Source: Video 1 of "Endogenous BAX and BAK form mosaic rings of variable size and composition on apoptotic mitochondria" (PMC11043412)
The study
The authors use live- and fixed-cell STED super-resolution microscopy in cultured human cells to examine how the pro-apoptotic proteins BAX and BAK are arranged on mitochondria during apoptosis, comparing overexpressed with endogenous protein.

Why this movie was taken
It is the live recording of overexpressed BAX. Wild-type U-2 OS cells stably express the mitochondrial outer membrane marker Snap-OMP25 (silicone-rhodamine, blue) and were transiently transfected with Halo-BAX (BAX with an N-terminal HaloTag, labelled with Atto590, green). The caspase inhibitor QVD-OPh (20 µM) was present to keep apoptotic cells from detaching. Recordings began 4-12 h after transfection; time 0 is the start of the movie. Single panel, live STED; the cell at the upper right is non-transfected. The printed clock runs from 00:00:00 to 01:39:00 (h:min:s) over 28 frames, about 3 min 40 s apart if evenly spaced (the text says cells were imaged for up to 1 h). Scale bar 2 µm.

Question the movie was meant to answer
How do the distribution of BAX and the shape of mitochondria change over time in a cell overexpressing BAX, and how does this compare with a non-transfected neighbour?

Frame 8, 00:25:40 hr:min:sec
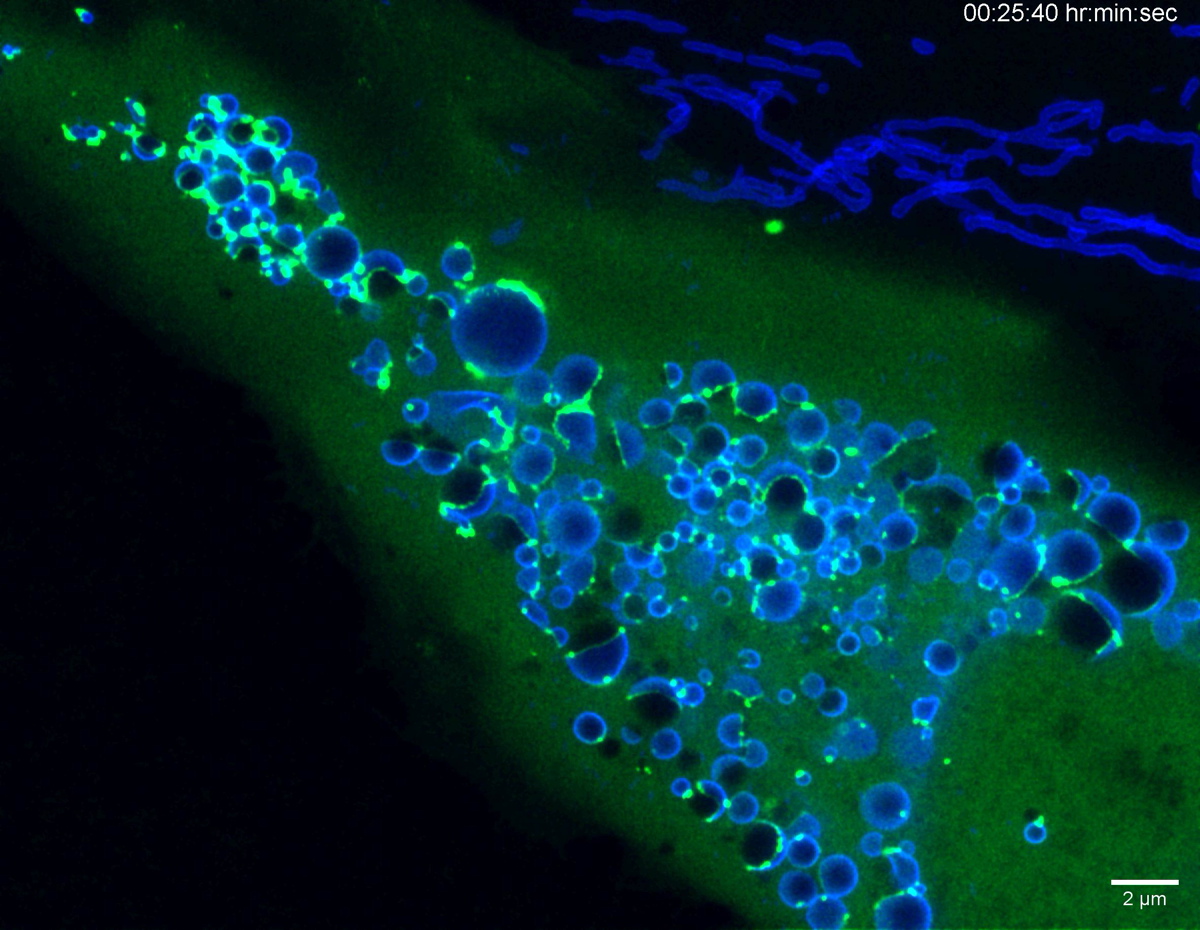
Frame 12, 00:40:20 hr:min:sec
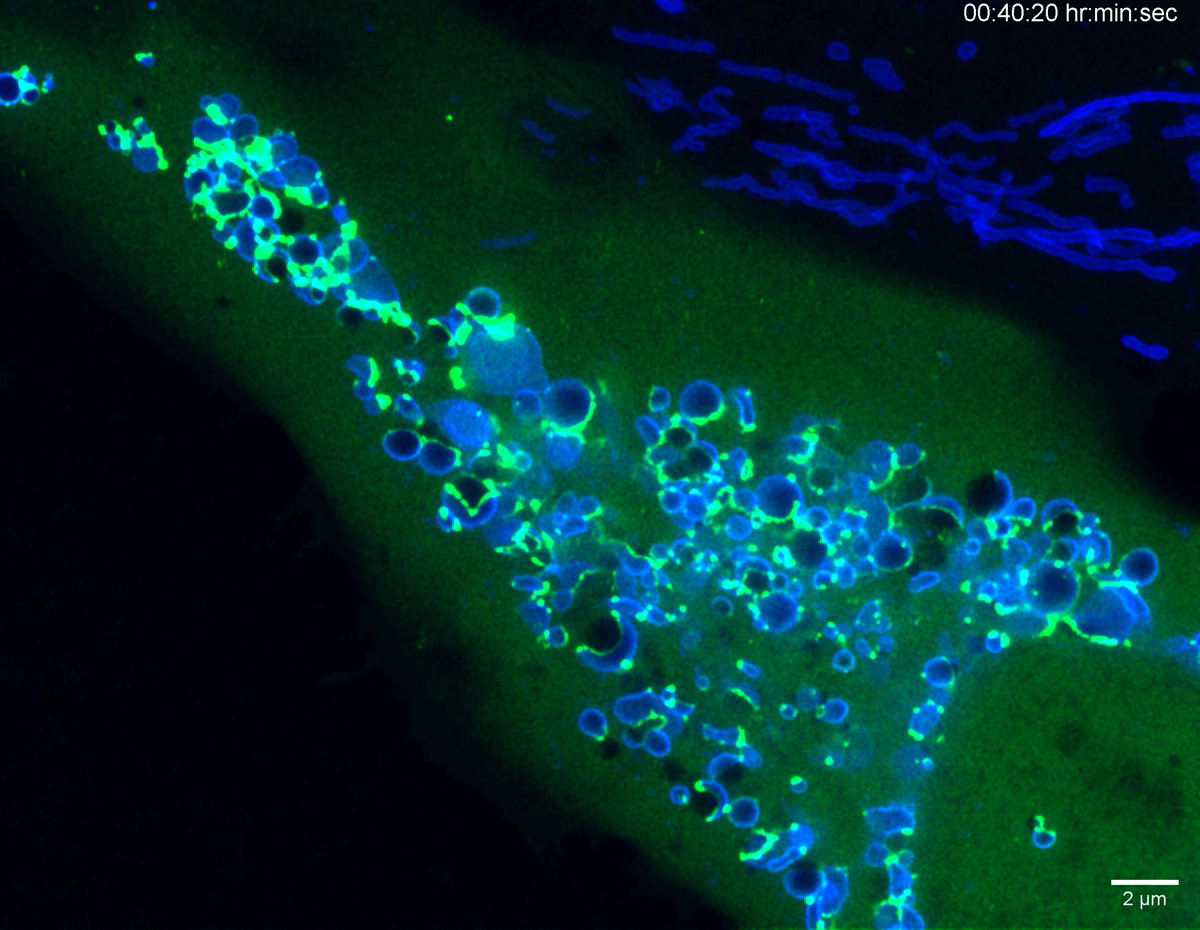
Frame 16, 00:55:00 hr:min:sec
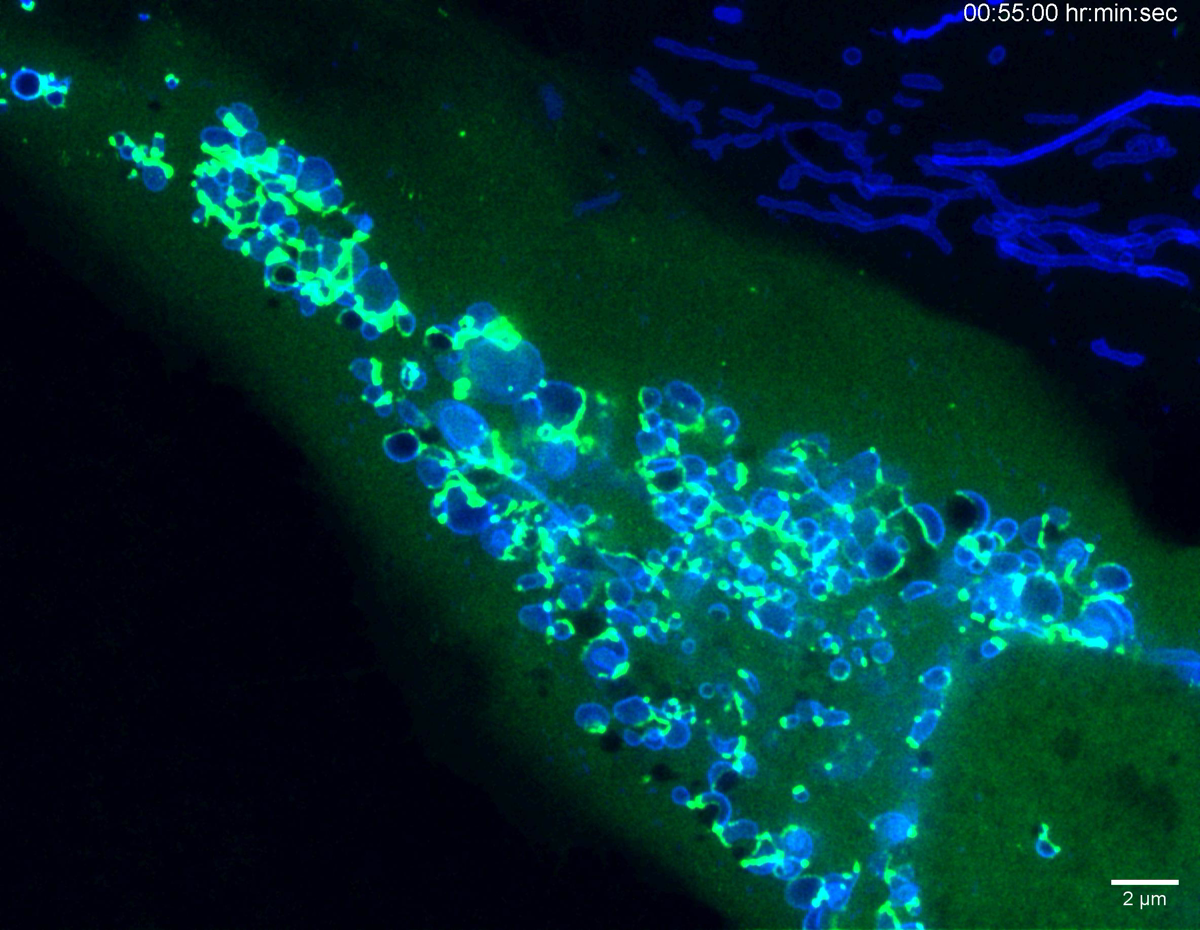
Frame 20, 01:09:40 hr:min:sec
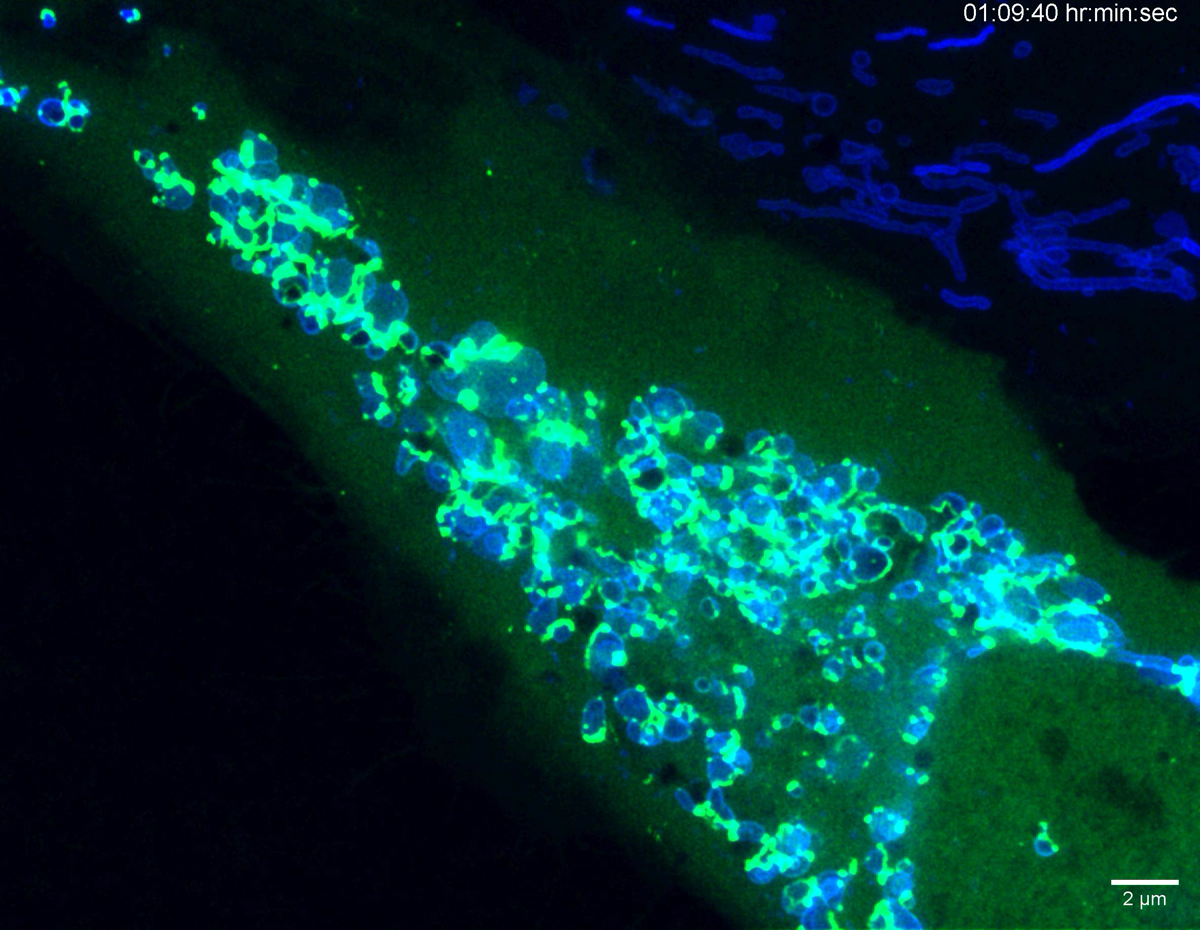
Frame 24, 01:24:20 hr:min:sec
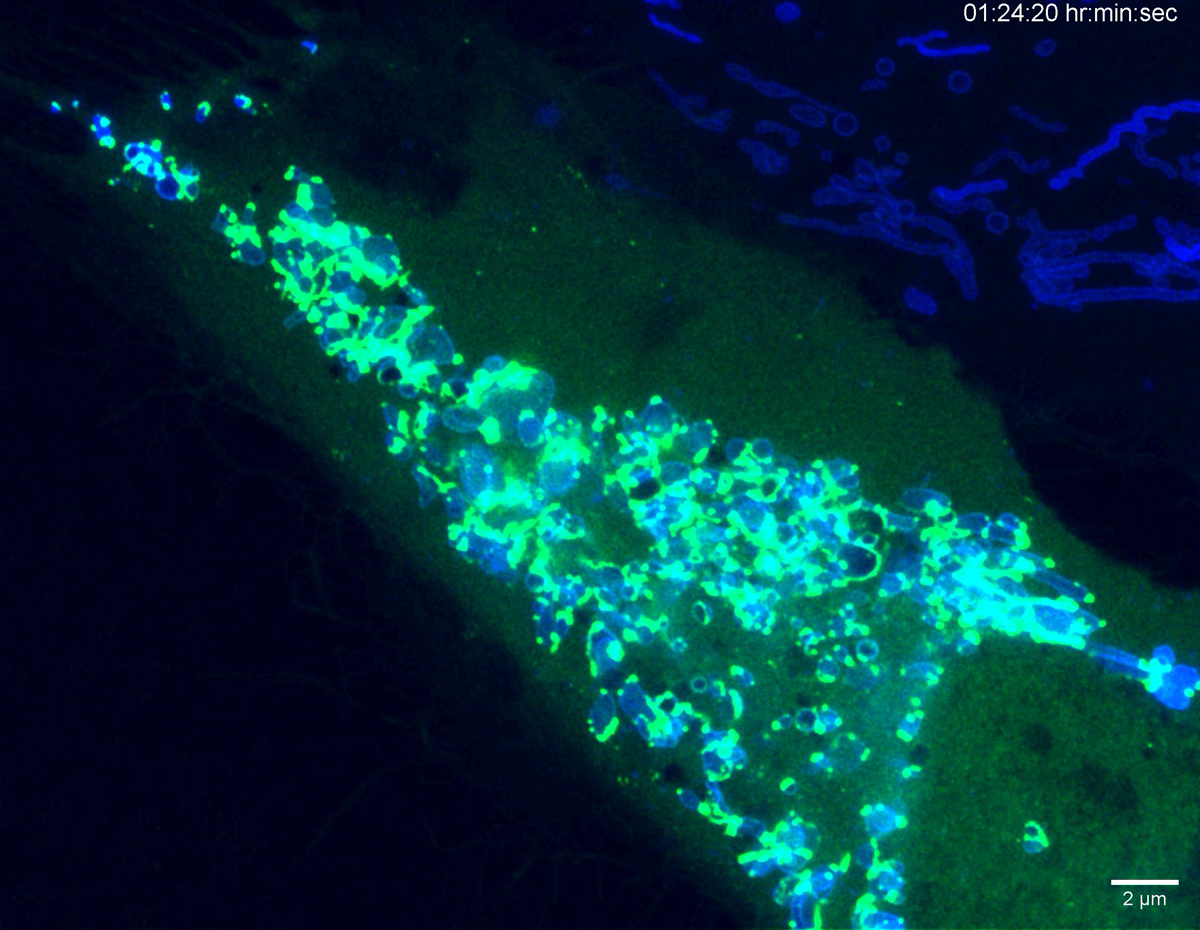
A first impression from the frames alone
A dim, BAX-free tubule stays elongated inside the Halo-BAX-filled area. Seen: one faint short OMP25 tubule lies over the diffuse Halo-BAX and drifts slowly. It bends but does not round up or gain a clear BAX deposit, while nearby organelles swell, open and collapse. It moves little in frames 25-28, when the transfected cell's tip is dragged several micrometres. Inference: it most likely belongs to a neighbour process above or below the transfected cell, which its dimness and weak coupling to retraction support. If it is inside the transfected cell, it is a mitochondrion resistant to BAX in a cytosol full of it.

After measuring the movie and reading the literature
BAX-free tubule probably belongs to overlapping neighbour cell
A faint, intact mitochondrion that seems to sit unharmed inside a dying BAX-filled cell more likely belongs to the healthy neighbour, whose edge overlaps the dying cell, although its owner cannot be proved from this movie.

No test here can settle which cell owns the reported tubule: that needs a z-stack or a membrane label. Motion and fading, which the first reader and I hoped would decide, did not.

The tubule itself is real. In this single movie it is segmented in 24 of 24 frames from frame 5, stays elongated, and shows no BAX deposit. It and a second faint object score BAX-positive in 0 of 46 object-frames, like the neighbour's mitochondria (0 of 136); transfected-cell organelles score positive in 79 of 122, or 28 of 37 by another threshold. Some transfected organelles therefore also score negative, and lack of BAX alone does not identify the owner.

The case for the neighbour rests on overlap. In frames 1-4 tubules lie over ground where green is 17-34, against 7 in neighbour-only and about 60 in transfected-only ground; one of them is continuous with the neighbour's network. The second object replaces a branched tubule that broke up by frame 4. In frame 2 that tubule was joined in projection to the overlapping cluster, though it was separate in frame 1 and at three of four thresholds in frame 3. When the dying cell retracts, the second object stays behind. By frame 28 the green beside it is about 7.5, the neighbour's level, while cell-free ground reads 1-2. This is the strongest evidence, but it concerns the second object.

For the reported tubule, ownership is inferred by analogy. Its origin is unseen, and in frame 28 it still lies over residual green. It ignores the dragged tip, but the transfected core moves equally little, and step by step the tubule follows neither cell well (residual 15.1 px against the neighbour, 14.7 against the core). Its brightness falls with the neighbour's (r = 0.75), but also with the transfected cell's (0.58). I put neighbour ownership at about 80% and a BAX-free mitochondrion in the transfected cell at about 12%.

The other three movies cannot test this. The source paper notes that the neighbour is spared; its Fig. 1A shows the overlap unmarked, and Fig. S1 does not address it. The nearest result for the rival is escape of small mitochondria from permeabilization (PMC12717247), so even that would be a known kind of event. Neither permeability nor resistance was measured. The finding is useful as a caution about this movie: a BAX-free mitochondrion over BAX-filled cytosol should not be called resistant until its cell is known.

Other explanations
1. A mitochondrion inside the transfected cell that stays free of visible BAX: about 12%. For: A lies over green about 54 in frames 5-9; first appears near a swollen BAX-coated organelle; its motion fits the transfected core as well as the neighbour; 43 of 122 transfected object-frames lack BAX by the same score. Against: overlap is demonstrated, and B, the nearest analogue, stays behind on neighbour-level ground.
2. Mitochondrion of a third untransfected cell: about 6%. Not separable here.
3. Debris, blur or noise: about 2%. Against: sharp, bending tubule in 24 of 24 frames.
4. Display processing: the paper's images were contrast-enhanced, background-subtracted in the BAX channel and smoothed for illustration, and the blue background rises from frame 23. This cannot create A but makes green and brightness comparisons approximate.

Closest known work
Nearest opened: PMC11043412 (source): same movie, neighbour reported as spared; overlap not mentioned in passages read.
PMC12717247 (opened, passages): small mitochondria can escape widespread MOMP in the same cell; relevant to the resistance rival only. Left as new if that rival were true: one more example, with BAX overexpression.
PMC4352766 (opened, passages): MOMP in a minority of mitochondria under sublethal stress; it cites Tait et al. 2010 on persisting intact mitochondria, which I did not find to open.
PMC5589231 (opened, passages): BAX recruitment rates and start times vary; no cell overlap in passages read.
PMC7810754 (abstract only): basal lamellipodia of neighbours in epithelial extrusion; different setting.
For the overlap reading, nothing is left as new beyond a caution about this movie.

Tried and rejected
Motion coupling as proof of ownership: rejected, since step correlations and residuals do not separate neighbour from transfected core. Parallel fading as proof: rejected, because the transfected cell fades too. My earlier claim that essentially every transfected organelle gains BAX: withdrawn; the counts are 79 of 122 and 28 of 37 object-frames. The first is biased low by bright BAX on adjacent organelles, the second high. My earlier claim that B was detached from the neighbour's network: narrowed to joined in projection in frame 2, because the link in frame 3 holds at one of four thresholds. Tracker failure in frames 5-7 repaired in a check. One neighbour template jumped (score 0.54) and was discarded. A dark outline in green under A was inconclusive, as A lies on a green gradient.

